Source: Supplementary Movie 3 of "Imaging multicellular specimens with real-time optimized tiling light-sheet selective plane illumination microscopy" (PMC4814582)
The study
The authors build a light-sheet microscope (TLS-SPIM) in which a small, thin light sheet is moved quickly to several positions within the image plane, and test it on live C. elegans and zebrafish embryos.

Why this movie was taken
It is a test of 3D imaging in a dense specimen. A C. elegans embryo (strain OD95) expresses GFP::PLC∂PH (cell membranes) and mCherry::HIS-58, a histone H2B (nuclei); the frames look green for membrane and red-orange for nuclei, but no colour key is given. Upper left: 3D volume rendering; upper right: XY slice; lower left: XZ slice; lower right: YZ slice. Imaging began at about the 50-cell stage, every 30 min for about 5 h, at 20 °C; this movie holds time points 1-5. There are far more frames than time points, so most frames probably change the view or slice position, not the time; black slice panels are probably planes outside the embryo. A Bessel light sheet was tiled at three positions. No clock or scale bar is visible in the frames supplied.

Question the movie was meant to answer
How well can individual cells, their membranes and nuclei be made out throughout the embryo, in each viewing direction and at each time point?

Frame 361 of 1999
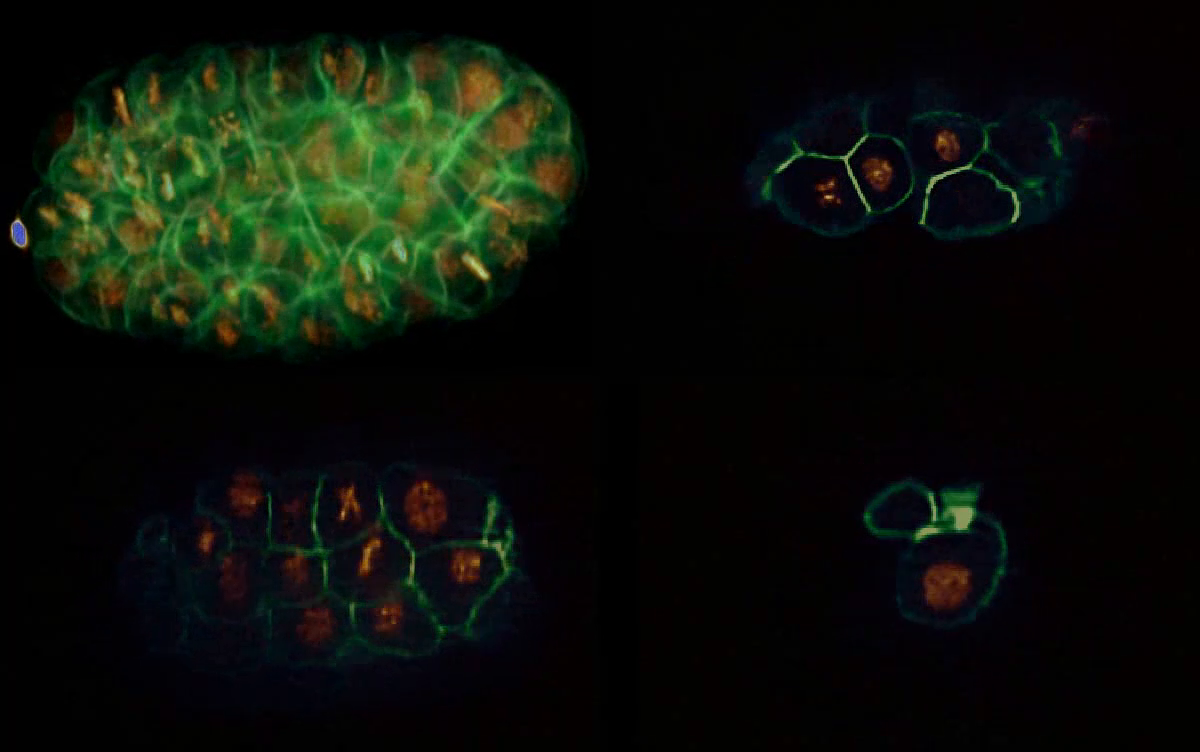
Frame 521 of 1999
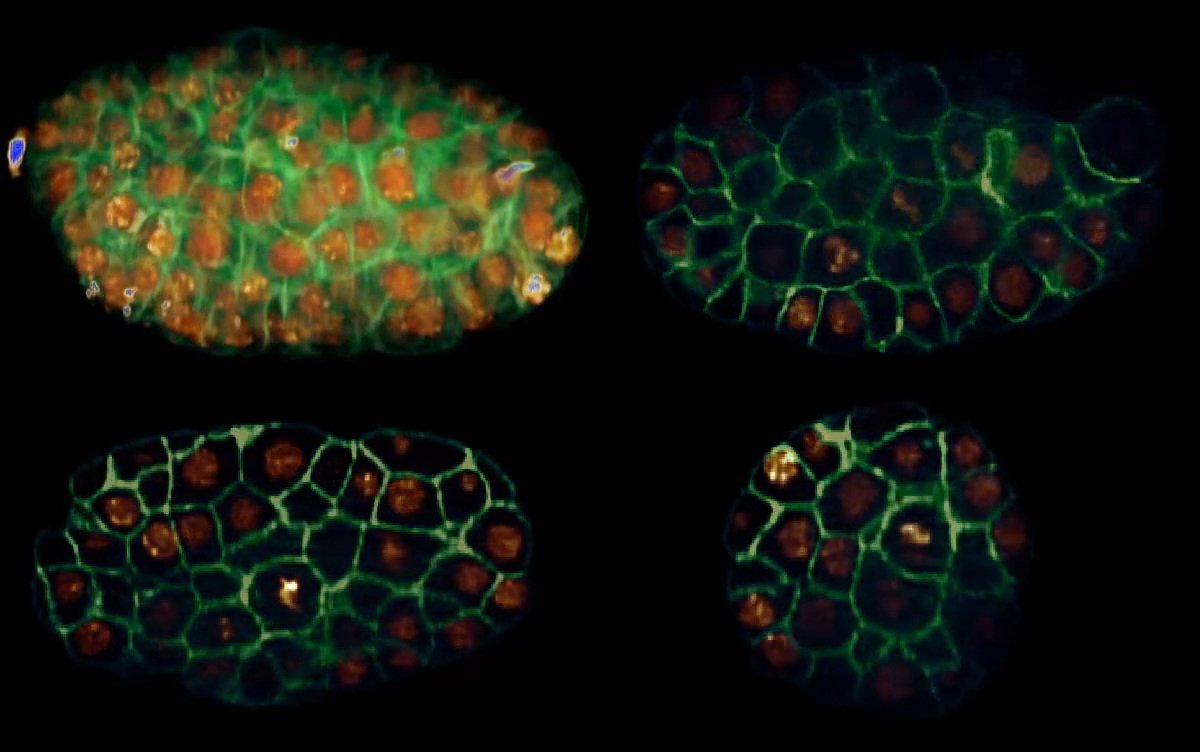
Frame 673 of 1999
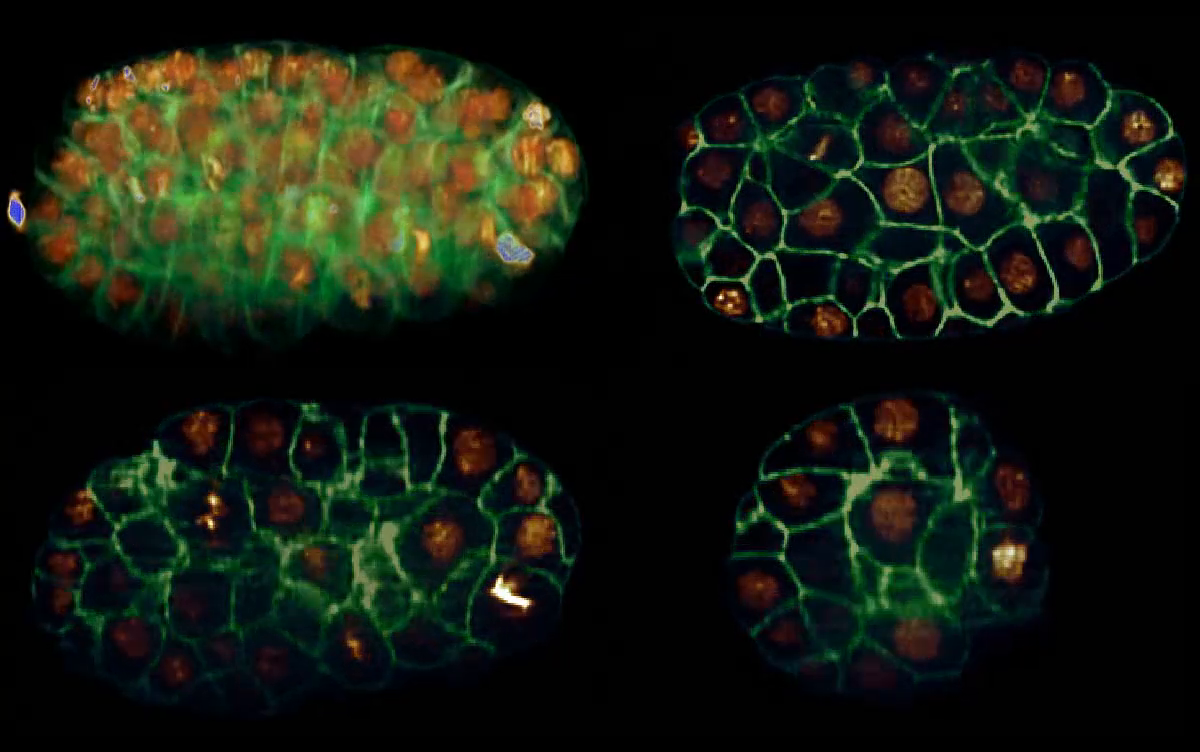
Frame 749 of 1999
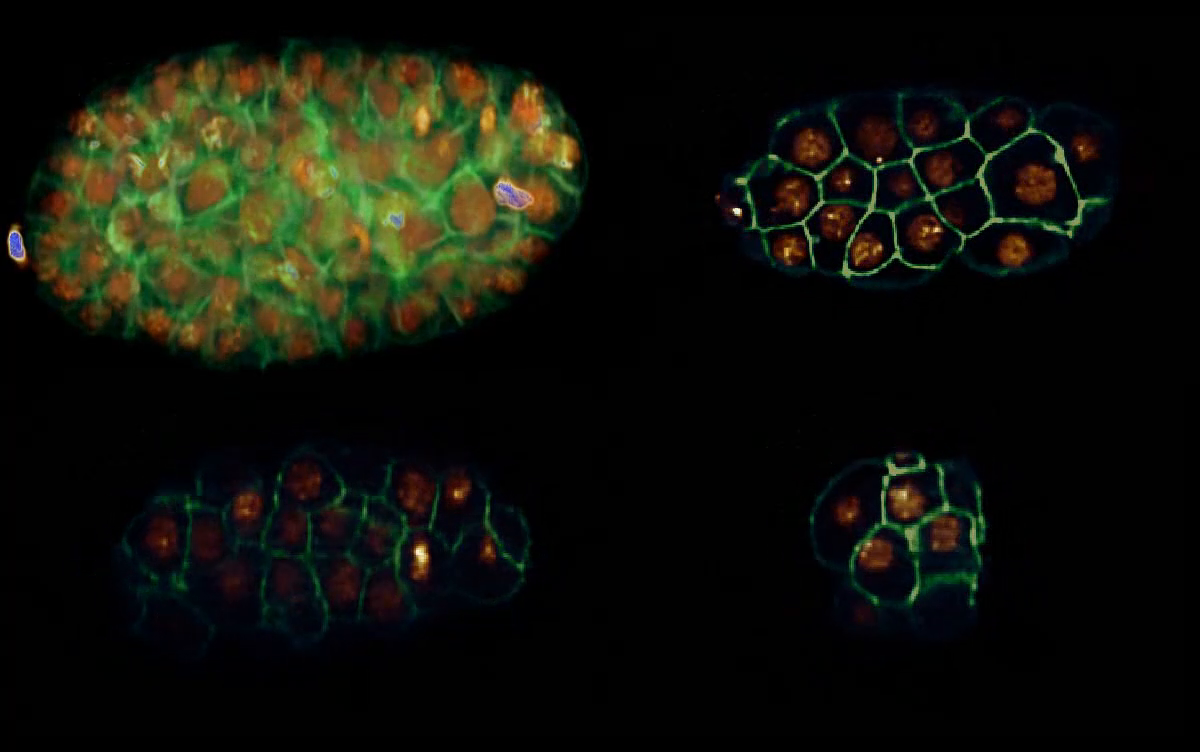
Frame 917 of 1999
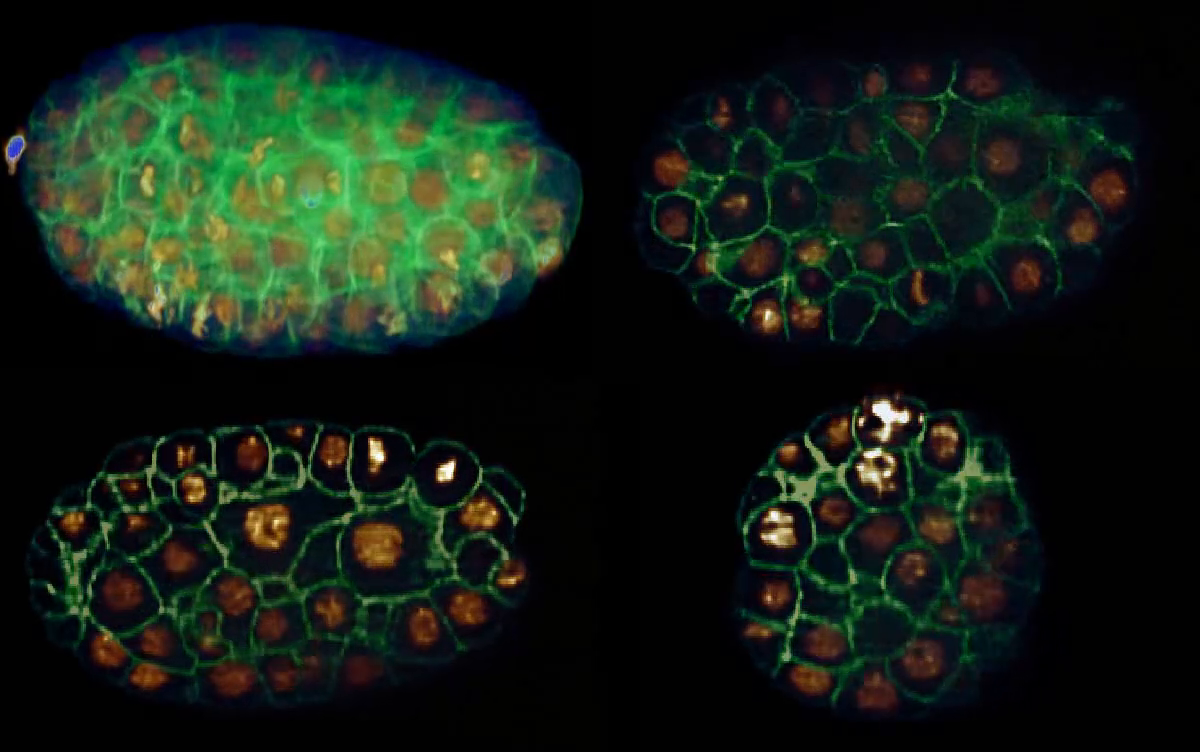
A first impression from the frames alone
Both reporters rise together in an undivided deep pair that resembles Z2/Z3. Seen: two adjacent deep nuclei are slightly brighter than their neighbours in the first time point (frame 286). One or both are clearly brighter at 628, both are saturated at 993-1027, and single members are among the brightest full-sized nuclei at 1381-1426 and 1761-1825. Their PLC∂PH outlines strengthen as well, they stay two, and they keep full-sized round nuclei while nearby cells divide. Inference: these are the quiescent germline sisters Z2/Z3. OD95 is usually described as carrying pie-1-driven transgenes, so new germline transcription could raise both proteins. Retained maternal product alone predicts no rise in total signal per cell, so the direction of change could separate the two explanations. Display scaling differs between time points, so the rise is not yet quantitative.

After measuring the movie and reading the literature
Undivided germ cell pair outshines its diluting neighbours
In one worm embryo, two inner cells that look like the future germ cells never divide and come to look brighter than the dividing body cells, strongly in the nuclear colour and slightly in the membrane colour, most simply because they keep mother-supplied fluorescent protein that the other cells dilute and lose.

A true rise per cell could not be tested: there are no raw intensities, the colour map clips and scaling between time points is unstated. What follows is contrast in one embryo and one cell pair.

The pair is real. Two full-size nuclei with strongly outlined cells are found at 10 of 10 time points, five here and five in the continuation (Supplementary Movie 4), always two. They start near the future concave side, sink in beside large gut-like cells, and end in the gut bend at comma stage. That is how Z2/Z3 behave; identity is a safe inference without a marker.

The red contrast is strong. In the XZ panel they are the two brightest nucleus-like bodies at 8 of 10 time points, third and fourth at the second, and only sixth and eighth at the first. Depth-matched XY ratios agree: 1.7, 3.2, 3.6, 4.1, 4.9, then 3.7-4.5, where later values are clipped. The green contrast is weak: about 1.3 times neighbours at first, 1.5-1.6 at time points 3-5, no gain later, and both members rank first at only 3 of 10. So 'both rise together' is only half supported. The pair also dims at time point 4, as does the soma, which points to a global display change.

The cheapest biology is retention. Z2/Z3 stop dividing while somatic cells divide and lose their maternal stock. WormBook reports that maternal product of a pie-1-promoter GFP:H2B reporter persists in embryos, declining after the 100-cell stage, with new germline expression first in late L1. Both transgenes here are pie-1 driven. This argues against the first reader's new transcription, though the 3'UTR differs. One measurement goes the other way: between the first two time points the pair's displayed value rises (about 82 to 115) while the soma's falls (50 to 35). Fixed scaling would make that synthesis, perhaps translation of maternal message kept in the germ line; a reset display would not. Compact G2 chromatin may add to the red.

No second embryo supports it. OD95 embryos in Movies 5 and 6 show membrane only, and no bright-outlined pair stood out, nor in Supplementary Figures 12 and 14.

The authors do not mention these cells, but Figure 1 shows the same contrast. The same transgenes are used to image primordial germ cells in L1 larvae. I found no published embryonic intensity course for this strain; the effect is of a known kind. Summed raw intensity per cell, or photoconversion, would separate retention from synthesis.

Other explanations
(1) Continued translation in Z2/Z3 of germline-retained maternal mRNA: 12% as main cause. For: TP1-TP2 displayed rise; germ-lineage translation contributes to PIE-1::GFP enrichment (PMC6288838, abstract only). Against: no absolute measurement; translation of these reporters in Z2/Z3 untested.
(2) New zygotic transcription in Z2/Z3 (first reader): 5%. For: same displayed rise; transient elongating polymerase after Z2/Z3 birth. Against: pie-1-promoter H2B reporter first seen only in late L1; the polymerase burst is followed by repression. Untested here.
(3) Chromatin state: G2-arrested, presumably 4N compact nuclei, more histone per volume: 5% as main cause, likely contributory to red; cannot explain the green outlines.
(4) Display artefact: 2% for the contrast itself, since the pair outranks all others within the same panel and TP in two independent slice panels; much more likely to have shaped the size and time course of the apparent rise.
(5) Dying cells: <1%. Full-size round nuclei and outlined cells persist at all TPs, unlike small bright bodies at frames 997 and 1809.

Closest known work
Nearest: PMC4966531, WormBook 'Transgenic solutions for the germline' (opened): pie-1 promoter with GFP:H2B; maternal product persists in embryos, declines after the 100-cell stage; germline expression first in late L1. Same promoter and core histone; differs in 3'UTR, and the passages read give no Z2/Z3 versus soma comparison. What is left as new: an uncalibrated view of one embryo in which the pair overtakes all other nuclei within about an hour.
PMC8339912 (opened): images the primordial germ line in L1 larvae with membrane and histone markers, with strains including ltIs37 and ltIs38. Same transgenes and cells, later stage, no embryonic intensity course.
PMC8294487 (opened): a different germline mCherry::H2B (naSi2) marks the PGCs and is zygotically expressed in L1.
PMC1484599 (opened): H3.3 reporters are lost from P lineage and Z2/Z3; opposite sign.
PMC3146070 (opened): Z2/Z3 G2 arrest; transient polymerase activation then repression.
PMC6288838 (abstract only): translation contributes to PIE-1::GFP enrichment.

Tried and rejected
Inverting the colour map to linear intensity: failed (red clips to white or mint, green mixes in). First red index zeroed mint pixels and exaggerated the TP4 dip; replaced and cross-checked in XZ. Polar body as non-dividing reference: saturated. Movies 5 and 6 as replicates: no OD95 histone channel; no obvious bright-outlined pair. In a check my automatic position match picked the wrong blob for one TP1 nucleus (frame 93); the right one (frame 277, x 414) is in the top-six list at 84. Literature searches for an OD95 or pie-1 H2B intensity course in Z2/Z3 found none, in openly licensed titles and abstracts only.

